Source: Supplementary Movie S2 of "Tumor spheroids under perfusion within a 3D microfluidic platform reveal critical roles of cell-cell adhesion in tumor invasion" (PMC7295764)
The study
The authors embed spheroids made from two human breast cell lines in 3D type I collagen inside a microfluidic device, pump medium slowly through the gel to imitate interstitial flow, and compare the cells with and without flow.

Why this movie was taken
It is the flow condition; a companion movie shows a spheroid without flow. The spheroid was made from a 1:1 mix of metastatic MDA-MB-231 cells (EGFP, green) and non-tumorigenic MCF-10A epithelial cells (dTomato, red), cultured 5 to 6 days before embedding in 1.5 mg/mL collagen. The colours mark cell type only; yellow is where green and red signals overlap in the image. Flow is 2.0 µm/s; its direction in the frame is not stated. Single panel, 10X widefield fluorescence at the middle plane of the spheroid, so out-of-focus cells look blurred. One frame every 20 min for about 36 h; t = 0 is when flow began, about 2 h after the gel set. The field is 420 µm × 420 µm; no printed clock or scale bar.

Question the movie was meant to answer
How do the spheroid and its two cell types behave over time in collagen under flow?

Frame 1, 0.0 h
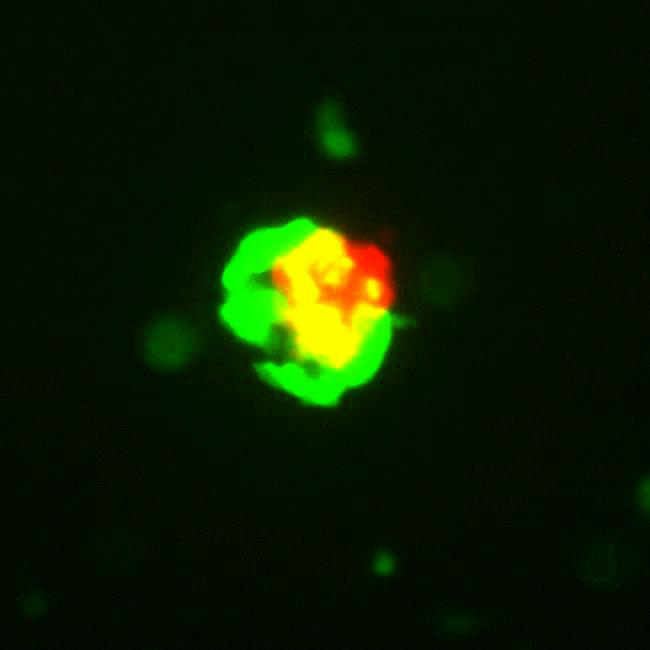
This is a small model tumour, about 115 µm across, in which two human breast cell types share one spheroid inside a collagen I gel. MCF-10A cells (dTomato) are epithelial and hold together through E-cadherin junctions. MDA-MB-231 cells (EGFP) are mesenchymal, largely lack E-cadherin, and in other collagen studies invade by pulling on fibres and degrading them with proteases. Fluid now starting to seep through the pores at 2 µm/s could load the cells and their matrix adhesions mechanically and skew secreted chemokines around them; the experiment asks whether the two populations stay together, rearrange or invade.

At flow onset the spheroid is compact and already partly sorted. MDA-MB-231 cells form an incomplete outer layer around an MCF-10A-rich core, which reaches the surface on one side. Weaker cadherin adhesion among the cancer cells probably put them outside during the 5–6 days of culture, where they meet collagen first. The broad overlap of the two markers probably reflects cells stacked in depth under widefield imaging, so it does not establish mixing or fusion. The border is mostly smooth, with one faint EGFP process projecting beside the exposed MCF-10A region, perhaps an early protrusion. Scattered, mostly rounded EGFP cells already lie in the gel, so they cannot be counted as escapees under flow.

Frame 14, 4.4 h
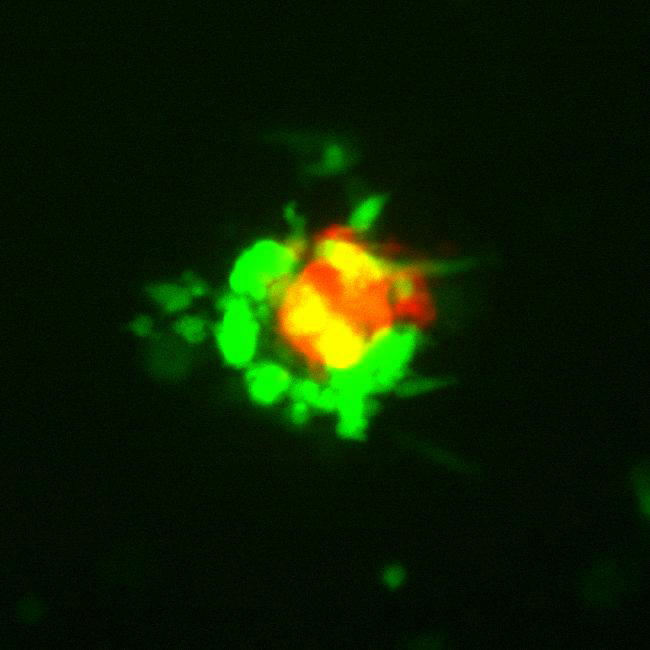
The MDA-MB-231 layer is breaking up into individually invading cells, while the MCF-10A core stays together. The smooth shell first roughens, and its first separate bodies and short protrusions appear at about 1.3–2 h. Dispersal speeds up after 3 h, and by 4.4 h several cancer cells lie up to about 50 µm beyond the shell on one flank. Others extend as spindles on other sides, and the remaining shell has split into clumps. Weak cell–cell adhesion probably lets these cells trade neighbours for integrin grip on collagen, with actomyosin pulling them along fibres. Proteases may help, but neither is visible here.

MCF-10A cells remain a coherent mass, probably held by E-cadherin, though its exposed edge becomes ragged and pushes outward slightly. Marker overlap shrinks, perhaps because cancer cells above or below the core have moved off. A cell already in the gel also spreads long processes, so the collagen itself supports spreading. Escape on several sides shows no clear flow bias, and this movie alone cannot attribute it to flow.

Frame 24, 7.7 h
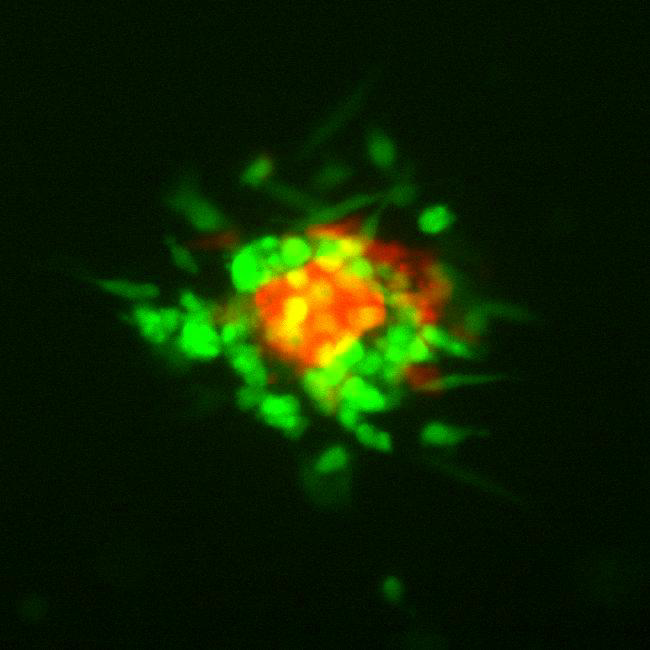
The cancer-cell shell is now dissolving into single cells and short strands, and MCF-10A cells are beginning to leave the core. From about 6 h, the MDA-MB-231 clumps split into distinct bodies. Spindles spread into the gel on most sides, while other cells stay rounded or in chains, so loss of cohesion and polarised migration are not in step. Spindles pointing in opposing directions argue against simple sweeping by flow.

A coherent MCF-10A mass now survives only at the centre. The flank already exposed to collagen loosens first, from about 5–6 h, into separate dTomato bodies with cancer cells between them and the core. Faint single dTomato bodies also appear away from it: one emerges beyond the core at about 5.7 h and is roughly 50 µm out by 6.4 h, later close to an EGFP cell, and an elongated one lies outside the opposite shoulder by 6.7–7.7 h. These cells may be following collagen tracks opened by MDA-MB-231 neighbours, or migrating on their own as E-cadherin contacts yield. Marker overlap over the core breaks up further, supporting departure of overlying or underlying cancer cells, though a focus shift could contribute.

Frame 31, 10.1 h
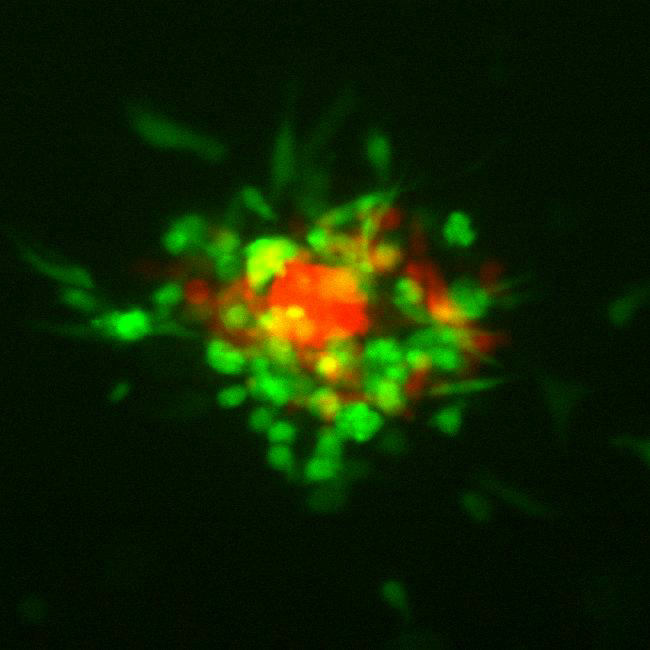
The spheroid is losing its two-layer structure, as the MCF-10A core shrinks and dTomato cells now lie among cancer cells on several sides. From about 8.4 h a gap widens between the core and the loosened MCF-10A flank, leaving those cells as a detached arc. The core narrows from roughly 80 to 65 µm, probably through shedding plus compaction by remaining E-cadherin contacts. Marker overlap recedes again, consistent with overlying cancer cells leaving, though focus could contribute.

MDA-MB-231 cells keep dispersing. One leaves a flank at about 30 µm/h, while another travels outward on the opposite side. A third becomes compact midway and then elongates again, so shape seems to switch during migration, probably as adhesion and contractility cycle. A flank clump becomes a bright body with long processes at both ends, while many cells nearer the core separate but stay rounded. Spread on opposing sides still gives no clear flow bias.

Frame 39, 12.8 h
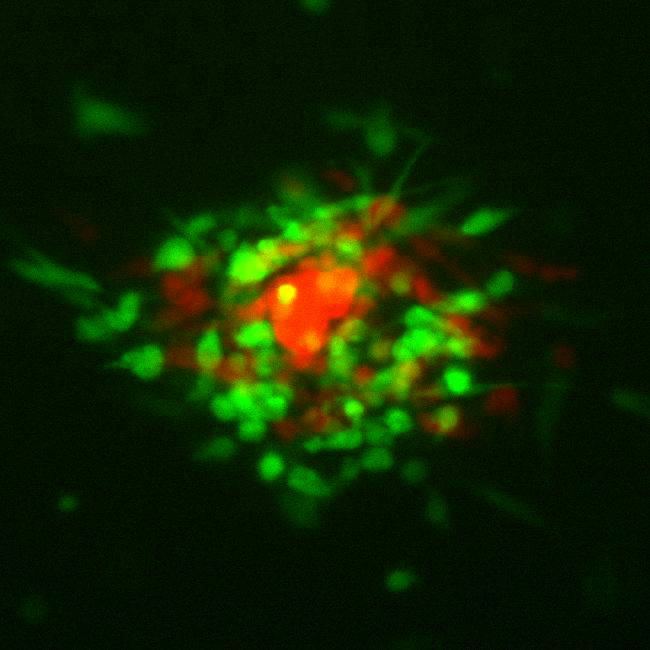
MCF-10A dispersal is now overtaking core cohesion: dTomato cells loosen on nearly every side, and the detached arc fragments. Some single cells on that flank lie outside most nearby cancer cells, and the farthest MCF-10A cells, on opposite sides, are roughly 140 µm from the core edge. Not all are simply trailing cancer-cell leaders, though older collagen tracks could still guide them. The remaining core narrows to about 55 µm in one direction while bulging in another, so shedding and rearrangement explain it better than uniform compaction. The cancer-cell cap also separates from it. One compact double-signal body persists there, perhaps a cancer cell lying over or within the core.

MDA-MB-231 cells keep switching shape. An outlying spindle rounds by 11.8 h, then spreads again; a rounded cell on another flank elongates. One escapee reaches the field edge at about 35 µm/h. A small compact EGFP body travels roughly the other way more than twice as fast, covering about 80 µm between 10.1 and 11.1 h, then stops. Its speed and abrupt halt could mean amoeboid squeezing through pores, or a loose cell or fragment carried by fluid until it lodged. The spindles' gradual, shape-changing advance fits active migration better, and no flow bias is clear.

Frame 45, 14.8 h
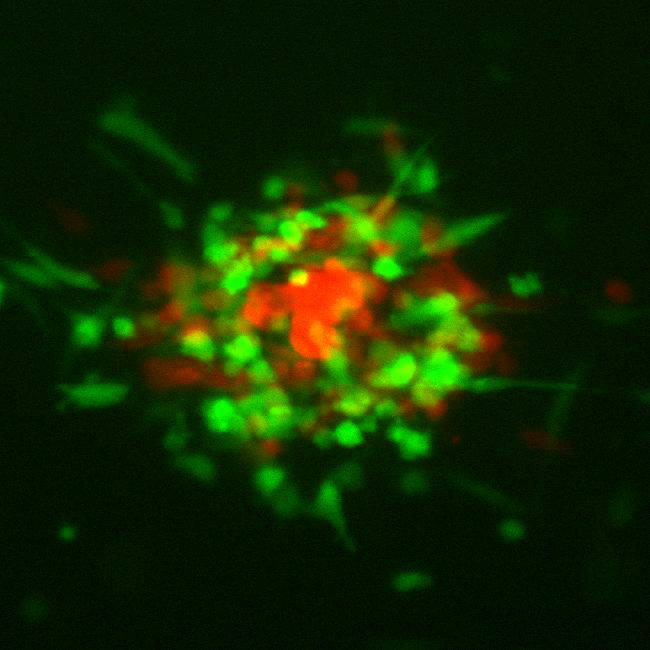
The MCF-10A core is changing from a compact mass into loosely joined lobes. From about 13.5 h a shoulder loosens on one side, leaving a notched outline, so cadherin contacts are probably yielding locally. The double-signal body slides to the core margin by 14.8 h, favouring a cancer cell overlapping the core in depth rather than a fused cell.

Detached MCF-10A cells are individually motile. The farthest advances at nearly 20 µm/h, elongated and then rounded, reaching about 170 µm from the core; a neighbour moves a similar distance but elongates. Another appears among cancer-cell spindles on a third side, where shared collagen tracks are plausible.

MDA-MB-231 cells advance in bursts: one covers about 40 µm in an hour, then nearly stops by 14.1 h; another, compact at first, extends outward at 14.5 h before its body follows. Cycles of protrusion, grip and contraction would explain this. One outlying cell stretches back toward the spheroid, and spread on opposing sides still shows no clear flow bias.

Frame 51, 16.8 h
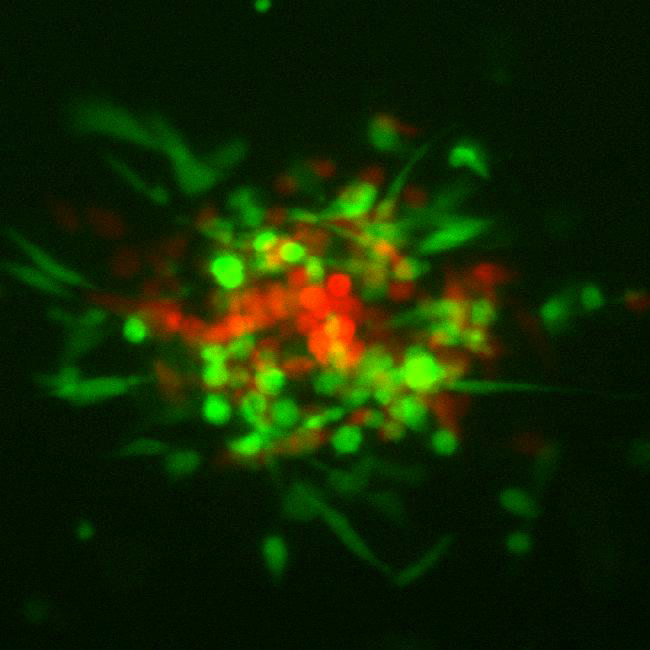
The MCF-10A core is unravelling into a chain rather than only shedding single cells. From about 15.5 h its side lobe stretches toward dTomato cells already on that flank, and by 16.8 h a beaded strand runs roughly 100 µm outward. Remaining cadherin contacts probably keep neighbours linked as outer cells pull, while weakening contacts let rounded cells become distinct in the compact part. Collagen tracks could guide the strand, but the fibres are not visible. The double-signal body at the core margin is no longer distinct by 15.5 h, again fitting overlap in depth.

Single MCF-10A cells vary: the farthest slows to about 6 µm/h, while another moves outward until 15.8 h and then turns back beside a cancer cell, arguing against steady drift.

One MDA-MB-231 cell beside the core rounds into a bright sphere about 20 µm across by 16.5 h, possibly preparing for mitosis, though no division follows yet. Elsewhere two spindles lengthen until their tips meet, and another cancer cell joins an outlying spindle, so dispersing cells still make contacts.

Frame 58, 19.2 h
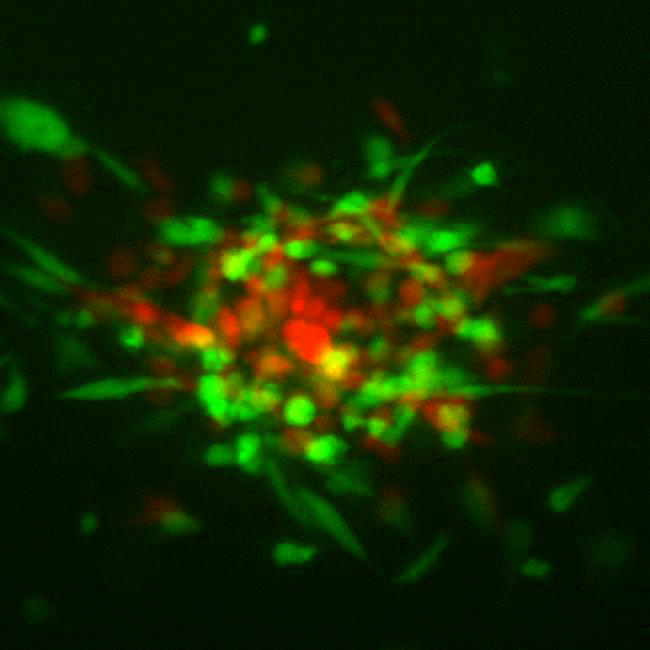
The MCF-10A core has thinned to a compact remnant only a few cells wide by 19.2 h, still loosely joined to the outer strand. Dimmer gaps open along the strand, so cadherin links between its segments are probably becoming sparse. A double-signal body brightens at the remnant by 18.2 h and then shifts to its margin, again consistent with a cancer cell overlapping it in depth.

MCF-10A cells both associate with and leave MDA-MB-231 neighbours. One heterotypic pair moves outward together about 20 µm in the last hour, with the cancer cell ahead at first and the two then side by side; another pair separates. The farthest MCF-10A cell moves back about 15 µm beside a cancer-cell spindle, and a different MCF-10A group stretches outward on that flank.

One elongated MDA-MB-231 body loses its long rear extension by 17.2 h, then advances at roughly 25 µm/h to the field edge while its rear catches up faster, as expected if trailing adhesions release under contraction. It looks two-lobed for a time, so it may be more than one cell. The large cancer-cell spheres lose their round shape without clear daughters, so the suspected mitosis gains no support.

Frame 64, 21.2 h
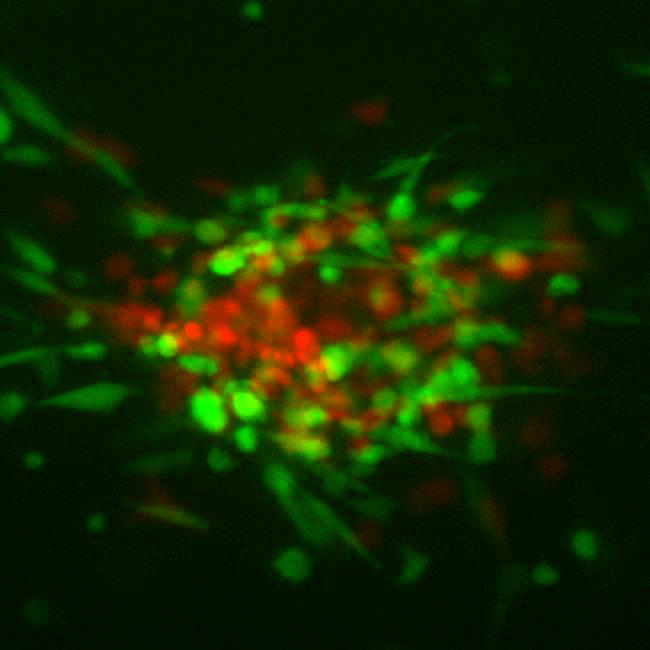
The MCF-10A remnant is now opening from within: a dim gap widens beside it from about 20.2 h, leaving one bright compact dTomato cell at its edge by 21.2 h. Its neighbours spread into rounded bodies that partly fill the earlier gap toward the outer strand. They probably trade neighbours while retaining some cadherin contacts. Blurred dTomato signal inside the gap means some cells may simply lie at another depth.

The double-signal body separates into adjacent EGFP- and dTomato-rich parts from 20.2 h, strengthening the overlap reading over fusion.

Mixed pairing remains transient: one MCF-10A cell turns back about 25 µm from an outlying cancer-cell neighbour, while another lies along an MDA-MB-231 spindle. At the field edge, a large EGFP body resolves into a spindle and smaller cells, more likely clustered cells separating than division, since no mitotic sequence is visible. Elsewhere, outlying cancer-cell spindles shorten and round, probably as adhesions release, with no clear flow bias.

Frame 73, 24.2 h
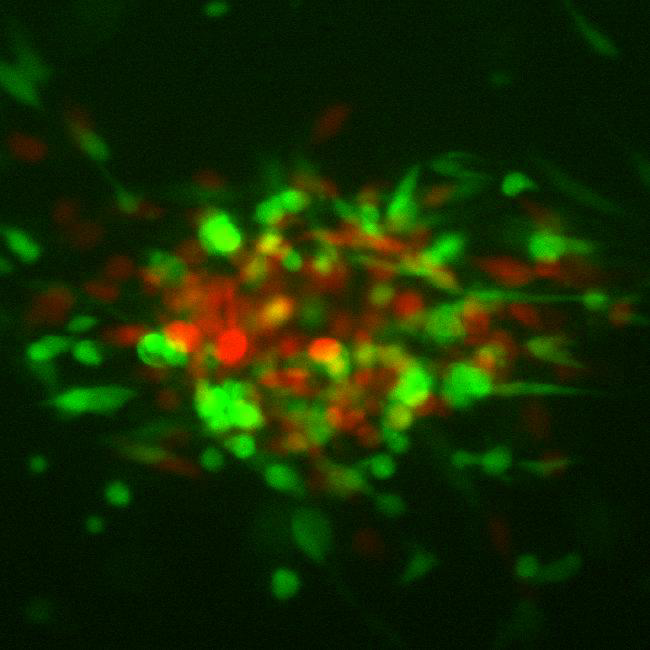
The last MCF-10A cells still partly hold together while members leave. A bright dTomato cell at the remnant's edge appears to pull free by about 22.2 h, elongates into the gap roughly 20 µm from its start, then rounds and stays beside an MDA-MB-231 cell. Scattered cells of both types appear in the gap by 24.2 h.

Outer-strand cells and the remnant have gathered into one loose cluster on the flank, which brightens until about 23.6 h and remains occupied at 24.2 h. A few large, bright, rounded dTomato cells now stand out while the bodies between them dim slightly, as if cells are beginning to spread out or leave the focal plane. Residual cadherin contacts probably keep the others together.

Along the gap's far margin, elongated MCF-10A cells align with cancer-cell spindles, suggesting shared collagen tracks. Several MDA-MB-231 cells instead shorten or gather into bright rounded clumps beside the remnant; no division is evident. Elsewhere a cancer cell moves about 30 µm outward, and dispersal in several directions still shows no clear flow bias.

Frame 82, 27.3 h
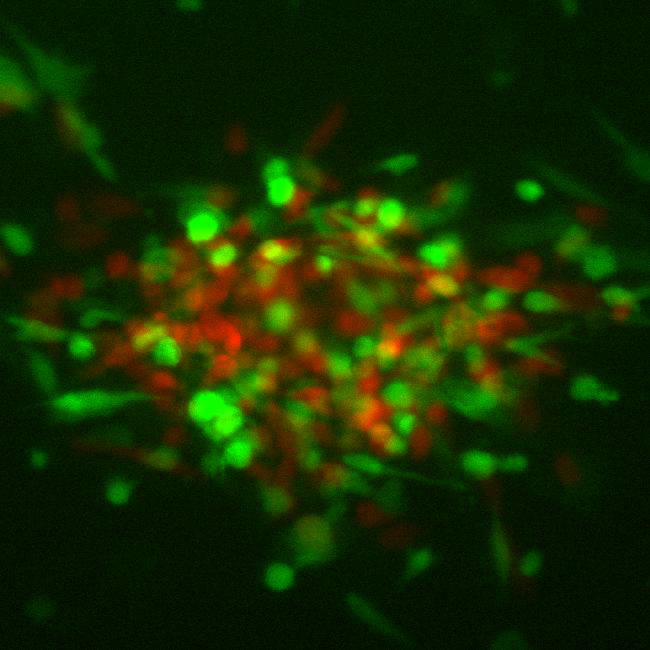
The centre has become a loose, mixed population rather than an MCF-10A core. MCF-10A cells form a broad patchwork around the dim gap, interspersed with MDA-MB-231 cells, and an EGFP-positive body persists within the gap. Its blur leaves depth uncertain. The MCF-10A cluster on the flank loses its brightest bodies gradually over about 24–25 h, and the large rounded cell gives way to smaller bodies there. Spreading apart, with some cells leaving the focal plane, would explain this; division is possible, but no daughters can be traced. Remaining cadherin contacts may hold the small groups.

Cancer-cell states still diverge: one bright clump separates into distinct spheres by 26.9 h, while a large outlying body stretches outward at 24.9 h and a separate spindle lies ahead by 25.6 h, perhaps one of two overlapping cells migrating away. Not all mixed pairing is brief: one outlying pair stays together throughout, and cancer-cell spindles remain aligned with MCF-10A cells along the gap's margin, consistent with shared collagen tracks. Both cell types now extend farther along one axis than across it, about equally at its two ends, so the spread follows an axis rather than one direction.

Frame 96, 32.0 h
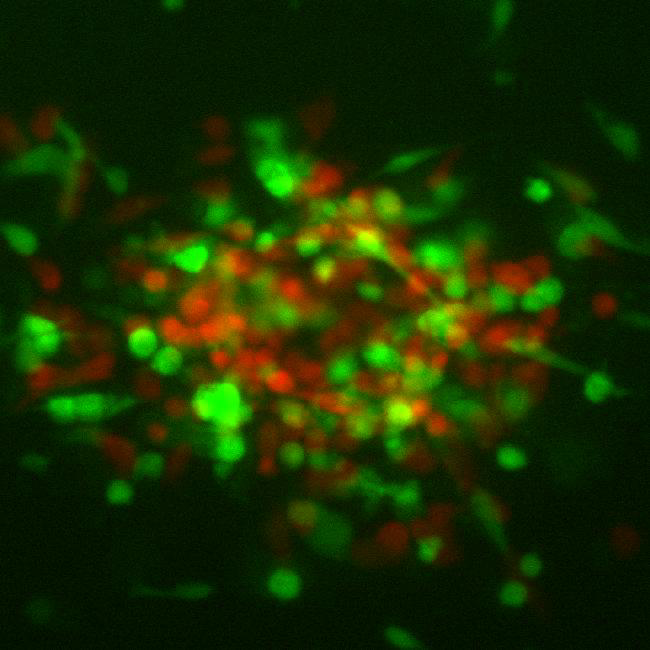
The mixed population is now mainly rearranging: its dense zone hardly widens, while individual cells still leave, return and change partners. One MCF-10A cell migrates outward about 55–60 µm at roughly 12 µm/h with no cancer-cell neighbour in view, so it needs no accompanying leader, though an older collagen track could guide it. On another flank a mixed pair separates as the MDA-MB-231 cell turns back toward the cluster by about 45 µm, leaving the MCF-10A cell outermost. A large outlying cancer cell also withdraws its edge-directed process and moves inward. These returns argue against simple sweeping by flow.

Around the persistent dim gap, crossing cancer-cell spindles give way to one prominent spindle with MCF-10A cells aligned along it, probably sharing a collagen track. The bright cancer-cell clump stays nearly in place, so some cells remain non-dispersing. Another spindle rounds as it moves outward, fitting continued adhesion–contractility cycling; no division can be traced.

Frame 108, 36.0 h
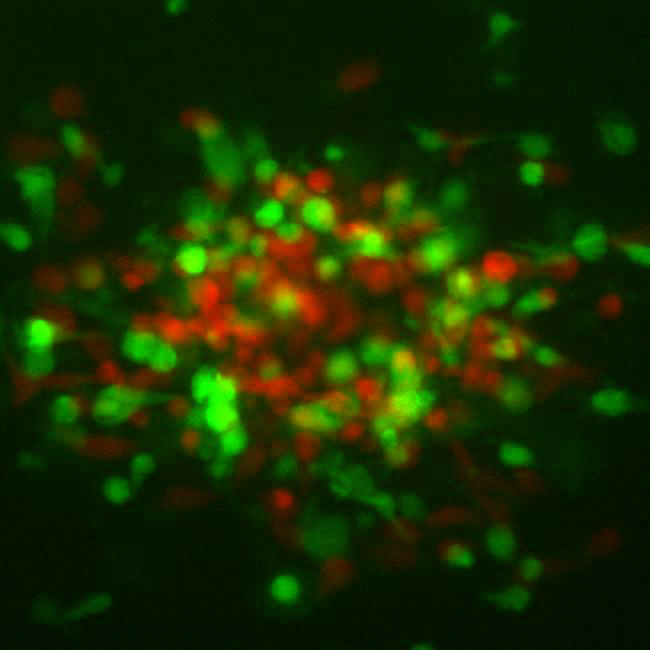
The system ends as a loose, mixed population still exchanging neighbours rather than re-forming a core, and its outlying cancer cells have largely rounded up. Until about 29 h, roughly a third of outlying MDA-MB-231 cells were more than twice as long as wide; after 33 h only about one in ten is. This suggests weaker adhesion or a shift toward a more amoeboid state. The prominent spindle at the gap's margin loses its long process after about 34 h and becomes compact, while the MCF-10A cells once aligned with it appear rounder, so that alignment was temporary. Blurred MCF-10A bodies increasingly occupy the gap, through inward movement or a depth change.

One cancer-cell clump loosens into separate rounded cells that settle nearer the centre, and the brightest, non-dispersing clump resolves into stacked spheres. Another MDA-MB-231 cell rounds by 32.6 h and stays spherical through 36 h without visible daughters, longer than a typical mitosis, so low adhesion or arrest is more likely.

Dispersal continues: a lone MCF-10A cell migrates outward nearly 40 µm, while on the opposite side a cancer-cell spindle travels about 60 µm. No flow bias is clear, and only the no-flow companion can show what flow contributes.

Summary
Two breast cell populations with different cohesion began as a partly sorted spheroid about 115 µm across and ended as a dispersed mixture. At flow onset, MDA-MB-231 cells formed an incomplete shell around an MCF-10A-rich core. The cancer cells left first: protrusions and separate bodies appeared by 1.3–2 h, and the shell fragmented by 4.4 h. Weak cadherin adhesion, integrin grip on collagen and actomyosin pulling probably drove this, but none was imaged.

The MCF-10A cells held together longer, probably through E-cadherin. They began loosening at 5–6 h, first on the exposed flank, with single cells out by 6.4 h. They fragmented on most sides by 12.8 h and strung out as a chain at 15.5–16.8 h. The remnant and strand held loosely until about 24 h, and no compact core remained by about 27 h.

Most tracked cells moved at roughly 6–35 µm/h in bursts, changed shape and sometimes turned back; one small EGFP body briefly reached about 80 µm/h. After 27 h the dense zone hardly widened, while neighbours kept exchanging, individual cells still left and cancer cells rounded up. Shrinking marker overlap and a separating double-signal body fit cells stacked in depth rather than fusion.

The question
The movie clearly shows that this spheroid disperses, with MDA-MB-231 cells leading and MCF-10A cells following hours later. Compare 0.0 h (shell and core), 10.1 h (cancer cells dispersed, core still compact), 16.8 h (core unravelling), and 24.2 and 36.0 h (loose cluster, then mixed population).

The no-flow companion suggests what flow adds. There, MDA-MB-231 cells also leave within hours, so escape itself does not need flow. But its MCF-10A cells remain one compact mass through 36 h, with only a few strands or cells outside, and most outlying cancer cells stay long spindles. Under flow, the MCF-10A mass scatters into single cells and the cancer cells are rounder. Flow weakening epithelial cohesion and favouring compact, less adhesive migration would fit; neither junctions nor adhesion was imaged.

This is one spheroid per condition, and the two began with different shell coverage, so spheroid variation could contribute. Flow direction is unknown. Other work finds that interstitial flow can bias tumour cells upstream or downstream (PMC10995429), so outward movement on opposing sides argues against simple sweeping but not against subtler guidance. By 27 h the spread is about twice as great along one axis, nearly equal at both ends. Cancer cells without flow also spread mainly along the same image axis, so the gel or device may set it. Cells already in the gel at 0 h, widefield blur and field-edge losses make escapee counts and mixing in depth uncertain.

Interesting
1. Some non-tumorigenic MCF-10A cells travelled without a visible cancer-cell leader, including one at 27–32 h. The intact MCF-10A mass in the no-flow companion, despite cancer-cell neighbours there too, makes cancer-cell signals or collagen contact alone a less likely cause; flow or flow-carried signals may be needed. I am confident of the movement, less of its cause. MCF-10A-only spheroids with and without flow, E-cadherin imaging and collagen reflectance would separate these.

2. Many outlying cells at 36.0 h sit beside the other cell type, although several followed pairs separated. This could mean brief heterotypic adhesion, shared tracks or chance overlap. Confidence is low to moderate. Confocal tracking, with neighbour contacts compared against randomised positions, would test it.

3. Outlying MDA-MB-231 cells become rounder late: the share more than twice as long as wide falls from about a third before 29 h to about a tenth after 33 h, while it stays near two thirds without flow. Matrix degradation, an amoeboid switch or arrest could explain this; light stress alone is less likely if illumination was the same. The trend is secure in this spheroid, its cause unknown. Protease or ROCK inhibition, cell-cycle and viability reporters, and replicate spheroids would help.

